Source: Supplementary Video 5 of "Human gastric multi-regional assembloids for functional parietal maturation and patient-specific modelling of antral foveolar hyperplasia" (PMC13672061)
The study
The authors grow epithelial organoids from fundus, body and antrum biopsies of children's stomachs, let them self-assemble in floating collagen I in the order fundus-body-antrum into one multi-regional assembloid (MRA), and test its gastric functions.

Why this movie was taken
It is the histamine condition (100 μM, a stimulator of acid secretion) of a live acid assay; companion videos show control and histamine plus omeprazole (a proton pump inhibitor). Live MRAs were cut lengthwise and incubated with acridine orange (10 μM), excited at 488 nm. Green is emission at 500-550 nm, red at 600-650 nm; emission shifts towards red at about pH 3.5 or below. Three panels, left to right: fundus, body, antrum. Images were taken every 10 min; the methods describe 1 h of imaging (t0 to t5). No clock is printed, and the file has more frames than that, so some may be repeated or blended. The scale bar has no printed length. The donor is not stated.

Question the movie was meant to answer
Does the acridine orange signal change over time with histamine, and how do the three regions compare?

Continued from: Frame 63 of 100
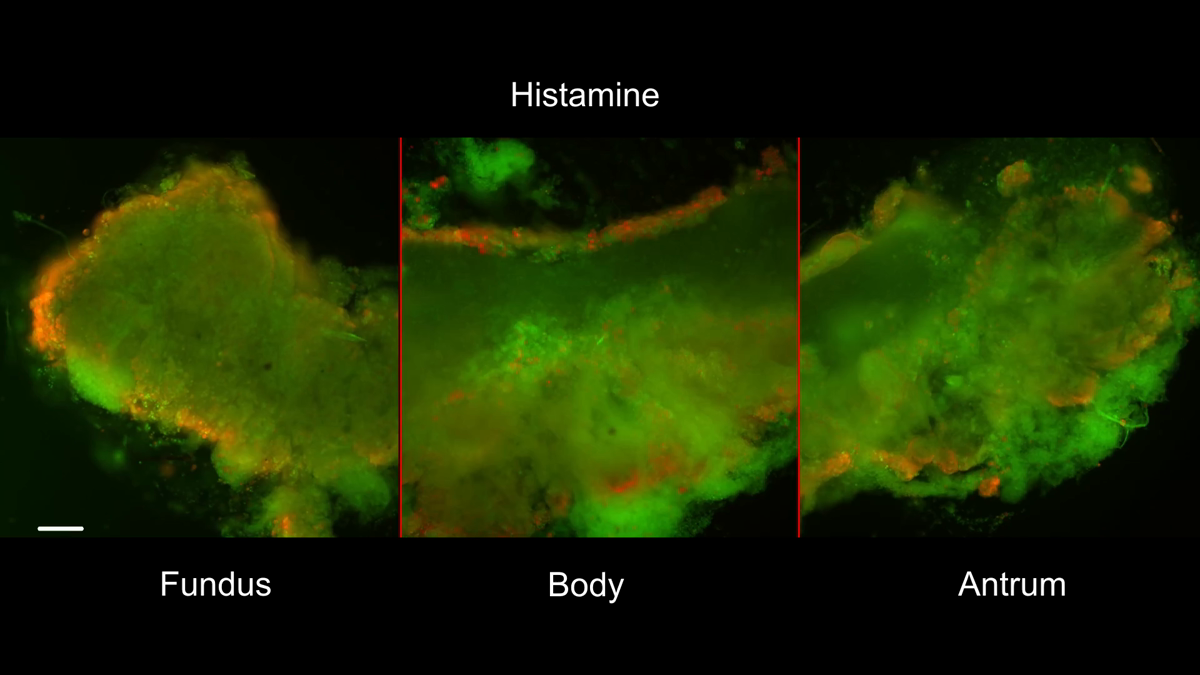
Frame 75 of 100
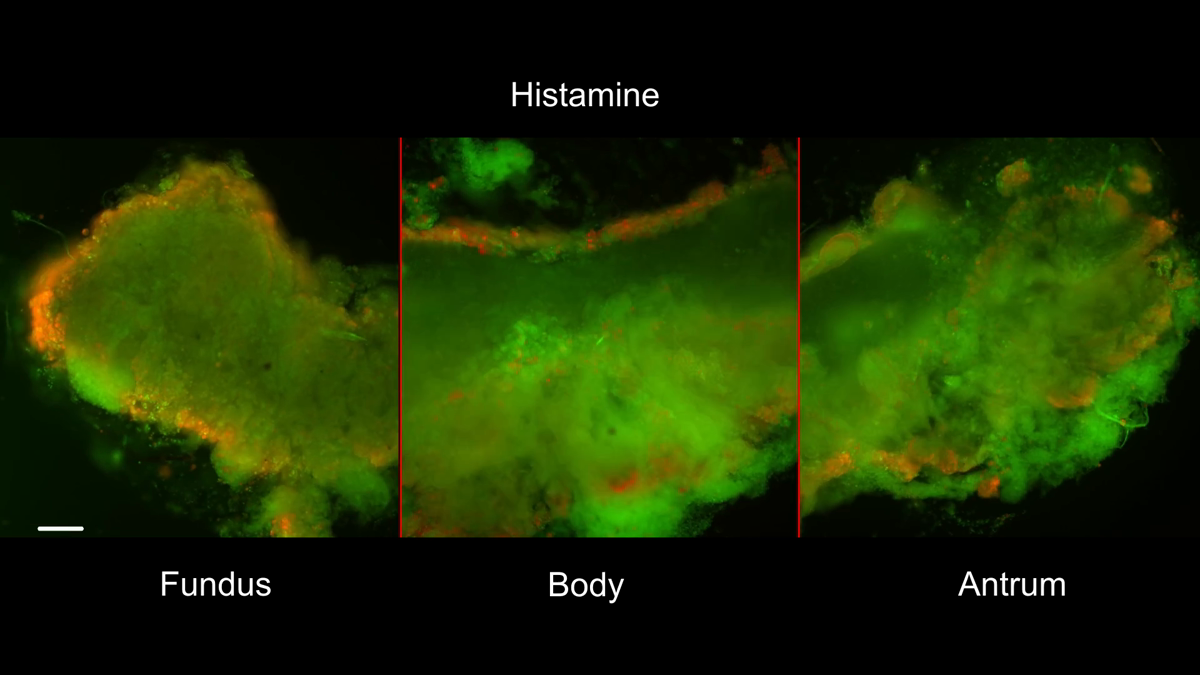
The body's deep tissue gains diffuse short-wavelength emission faster than before, about 18% over two new images, so more of its dye now reports weakly acidic or neutral surroundings. The lift is strongest around and above the deeper fold. The fold's core and the edge band stay long-wavelength, but the deep tissue around them falls slightly at long wavelength, the puncta in the cell cluster lose some contrast, and the loose cells beside the band, bright earlier, fade markedly. Small acidic compartments may therefore be losing protons and dye. Acridine orange under blue light is known to break down lysosomal proton gradients and shift cells toward short-wavelength emission (PMC10459729). Dye still penetrating the thick tissue and binding nucleic acid fits the rise too, and a brighter haze would mask puncta.

The antral interior rises by about 6% at short wavelength with its folds in place, while the fundic rim gains about 7% at long wavelength. The body's two steps enlarge a trend that has run through several images, so this is a real redistribution of dye or change in its uptake. A falling long-to-short-wavelength ratio here would still not show that parietal pumping has slowed.

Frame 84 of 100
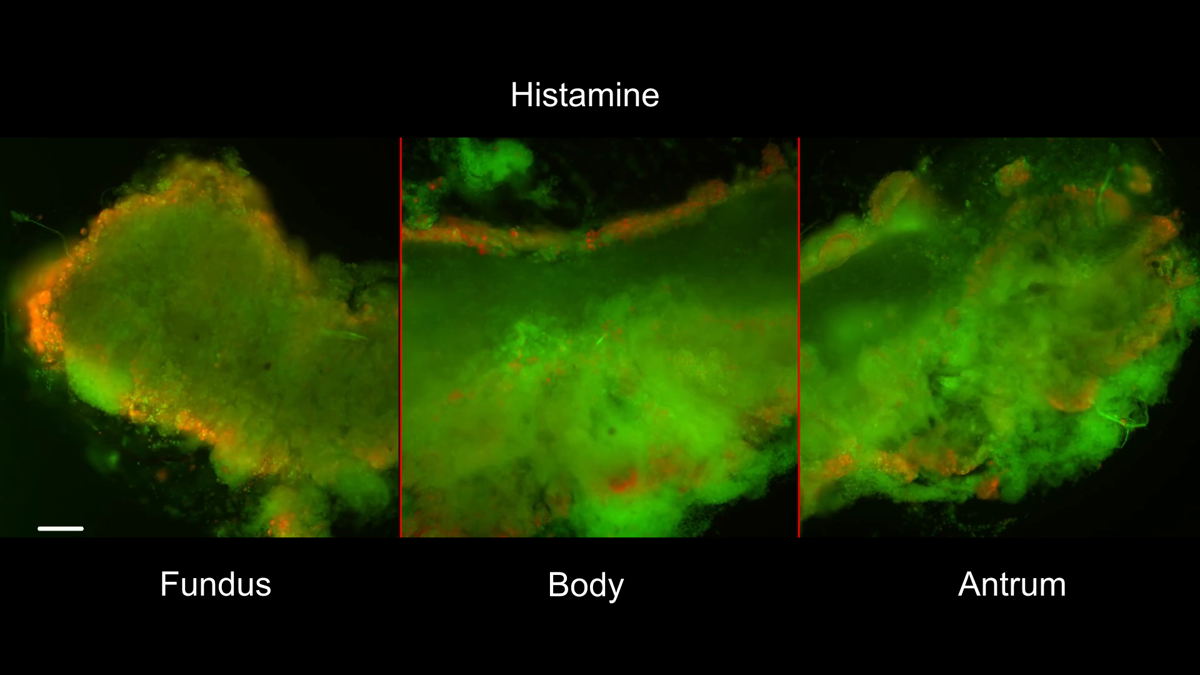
The antral and body epithelia shift further toward short-wavelength emission, while the fundic margin still gains acid-shifted signal. Antral tissue brightens across its interior by about 14%, in two steps that are two new images, and its fold rims look less red-shifted. The body's deep tissue rises by about 9% in one step, its largest yet in absolute terms, while its long-wavelength signal slips a little further and the edge band and fold core stay long-wavelength. Partial leakage from lysosomes or other acidic compartments fits this combination; continued dye entry and nucleic-acid binding fit the short-wavelength part.

In the fundus, the outer rim spreads outward as a broader long-wavelength fringe, about 10% stronger, with bright spots resolved within it, while the interior hardly changes. Slight bulging or tilting of the cut edge probably exposes more dye-laden cells and blurs the outermost part, although added parietal acid trapping remains possible. The regions thus diverge: the fundus keeps a strong acid-shifted margin as antral and body long-wavelength dominance weakens, but geometry and rising short-wavelength signal confound any comparison by ratio.

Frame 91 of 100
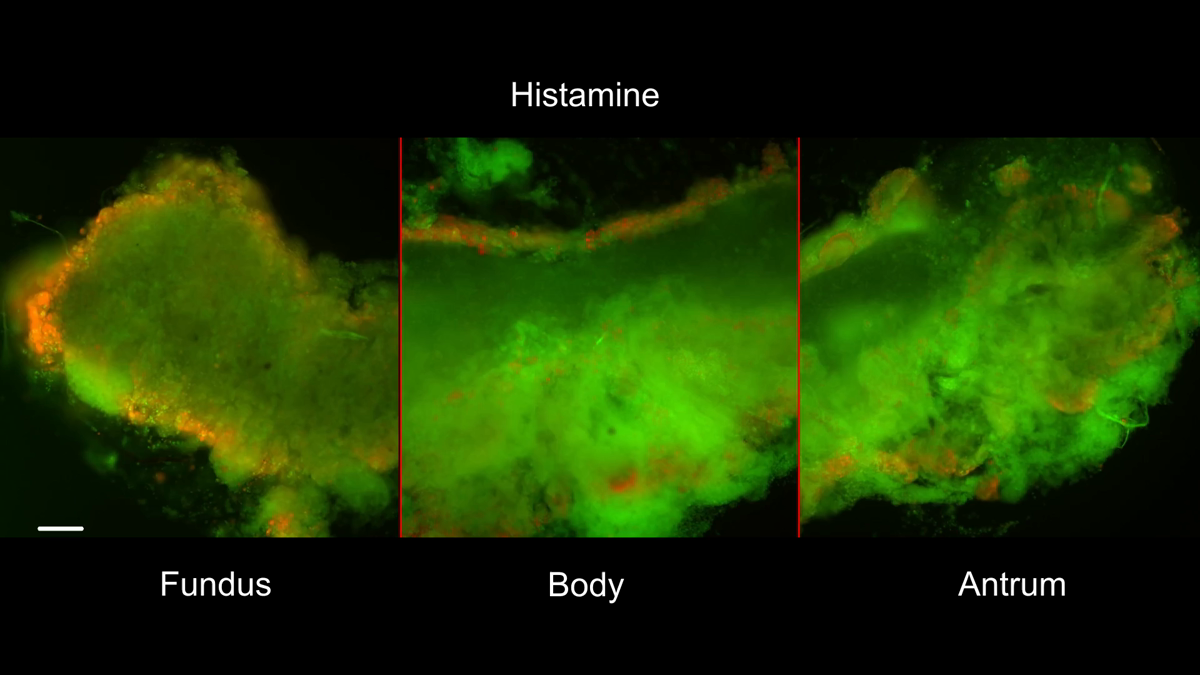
The body and antrum make their largest short-wavelength rise so far, about 12% in the body's deep tissue and 11% in the antral interior, while the fundic interior rises by only about 1%. In the body the lift also reaches the dim zone between the edge band and the deeper tissue. It is graded by place: the tissue beside the deep fold gains most, the loose short-wavelength clump much less, and the fluid outside the tissue nothing. Such a pattern points to more short-wavelength dye in the thick tissue and not to a uniform change of display.

The fold core, edge band and fundic rim stay long-wavelength, so the strongest acid-trapping sites have not emptied. The body's puncta, however, stand out less again, and the deep tissue slips slightly at long wavelength as it brightens at short. That is the direction expected if light-stressed lysosomes leak dye, although haze over the puncta and dye binding to nucleic acid could give the same appearance. The step looks abrupt because a new image follows a run of repeats. The long-to-short-wavelength ratio falls here without showing less parietal pumping, so any response to histamine remains unresolved.

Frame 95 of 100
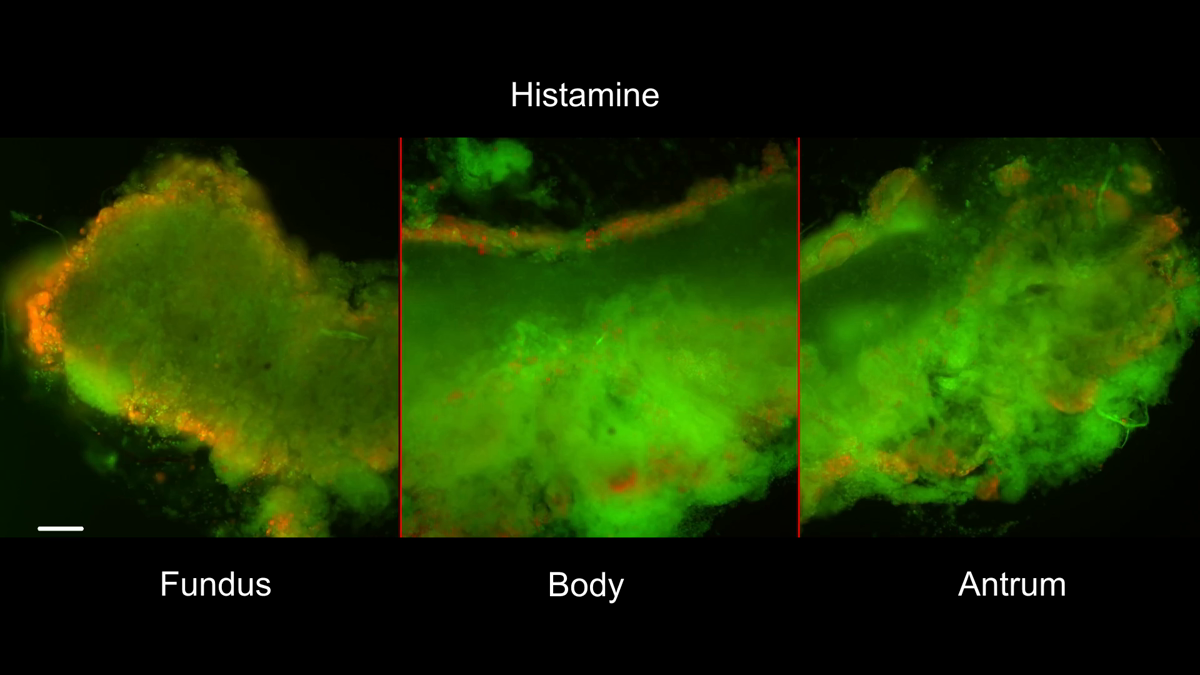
The epithelium shows no resolvable change in acid trapping in any region. The fundic rim, the body's edge band and fold core, and the antral fold rims keep their long-wavelength emission, and even the loose cells beside the fundus stay in place. These frames repeat one image, so they cannot show whether parietal cells are still pumping or have reached a plateau.

The short-wavelength lift noted at frame 91 neither grows nor spreads from the acidic sites, but in repeated frames this says nothing about leakage.

The ranking I gave at frame 11, with the body leading, no longer describes the tissue: the fundic margin now holds the strongest continuous acid-shifted signal, while the body's is confined to its band, fold core and a few faded puncta. Native parietal cells are abundant in both fundus and body, so their abundance alone would not predict this difference. The fundic edge's geometry, lysosomal loading, and the body's rising short-wavelength haze are alternatives.

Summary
The assembloid is a human gastric epithelium in which histamine should raise cAMP in parietal cells and bring H+/K+-ATPase to their apical membranes. Acridine orange accumulates in the resulting acid spaces, but also in lysosomes. The movie repeats 14 distinct images of fundus and antrum and 13 of the body, changing at different frames. At one image per 10 min that would be about 2 h, longer than the 1 h in the methods, so no rate can be given.

At frame 1, all three regions already contain acid-shifted dye at margins or folds. By frame 5, loose granular cells have thinned in fundus and antrum, and the body's edge band, puncta and deep fold stand out at long wavelength, largely because short-wavelength emission fell. From frame 12 on, the fundic rim gains image after image, its long-wavelength signal roughly doubling by the end (frames 12 to 91) as it broadens outward. The lower antral folds bead and crumple progressively from about frame 31. Short-wavelength emission creeps up in the body from about frame 28 and accelerates: it nearly doubles in the deep tissue by the end and rises by over half in the antral interior. Each abrupt step is a new image in that trend.

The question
Yes, the acridine orange signal changes over time, and differently by region. The fundus gives the only sustained gain: its long-to-short-wavelength ratio rises from about 0.5 to 0.75, nearly all by frame 12, and its rim then keeps growing. The body rises early (0.56 to 0.77 by frame 5), then falls to 0.45. The antrum rises slightly (0.52 to 0.62 by frame 14), then also falls to 0.45.

In the companion movies, the fundus ratio ends where it began in the control (0.64) and slightly lower with histamine plus omeprazole (0.59 to 0.52). That fits a pump-dependent fundic response to histamine. It is not proof: each movie shows one assembloid, display and focus vary between images, and long-wavelength rims persist with omeprazole, where the fundic rim still brightens. So the rim's long-wavelength signal alone cannot be equated with parietal acid.

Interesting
1. Several lower antral folds bead and crumple, mostly between frames 31 and 57. A detached round body beside them turns knobbly at constant size, brightens until about frame 41, then dims. Cells may be contracting or rounding under light and dye stress, or closed lumens may have lost fluid. I am sure of the shape change, unsure of the cause. Test with z-stacks, a viability dye, and reduced illumination with and without histamine.

2. Short-wavelength emission rises at an accelerating pace in deep body and antral tissue, while long-wavelength signal in the deep body slips and puncta and loose cells fade. Blue light can make acridine orange-loaded lysosomes leak and shift cells this way (PMC10459729); dye penetration and nucleic-acid binding are alternatives. The control body's ratio also falls late (0.72 to 0.58), so histamine is probably not required. I am confident of the trend, moderately of leakage. Test with varied light dose, raw single-channel intensities and a lysosomal integrity reporter.

3. Acid-shifted dye in the fundus concentrates in a granular margin, with little in the broad interior. Acid-trapping cells may lie there, or the edge may give better dye access or a thicker light path; similar rims under omeprazole favour a shared, pump-independent component. I am confident of the pattern, not of parietal identity. Test by staining the same tissue for H+/K+-ATPase and LAMP1, and by comparing omeprazole with bafilomycin.

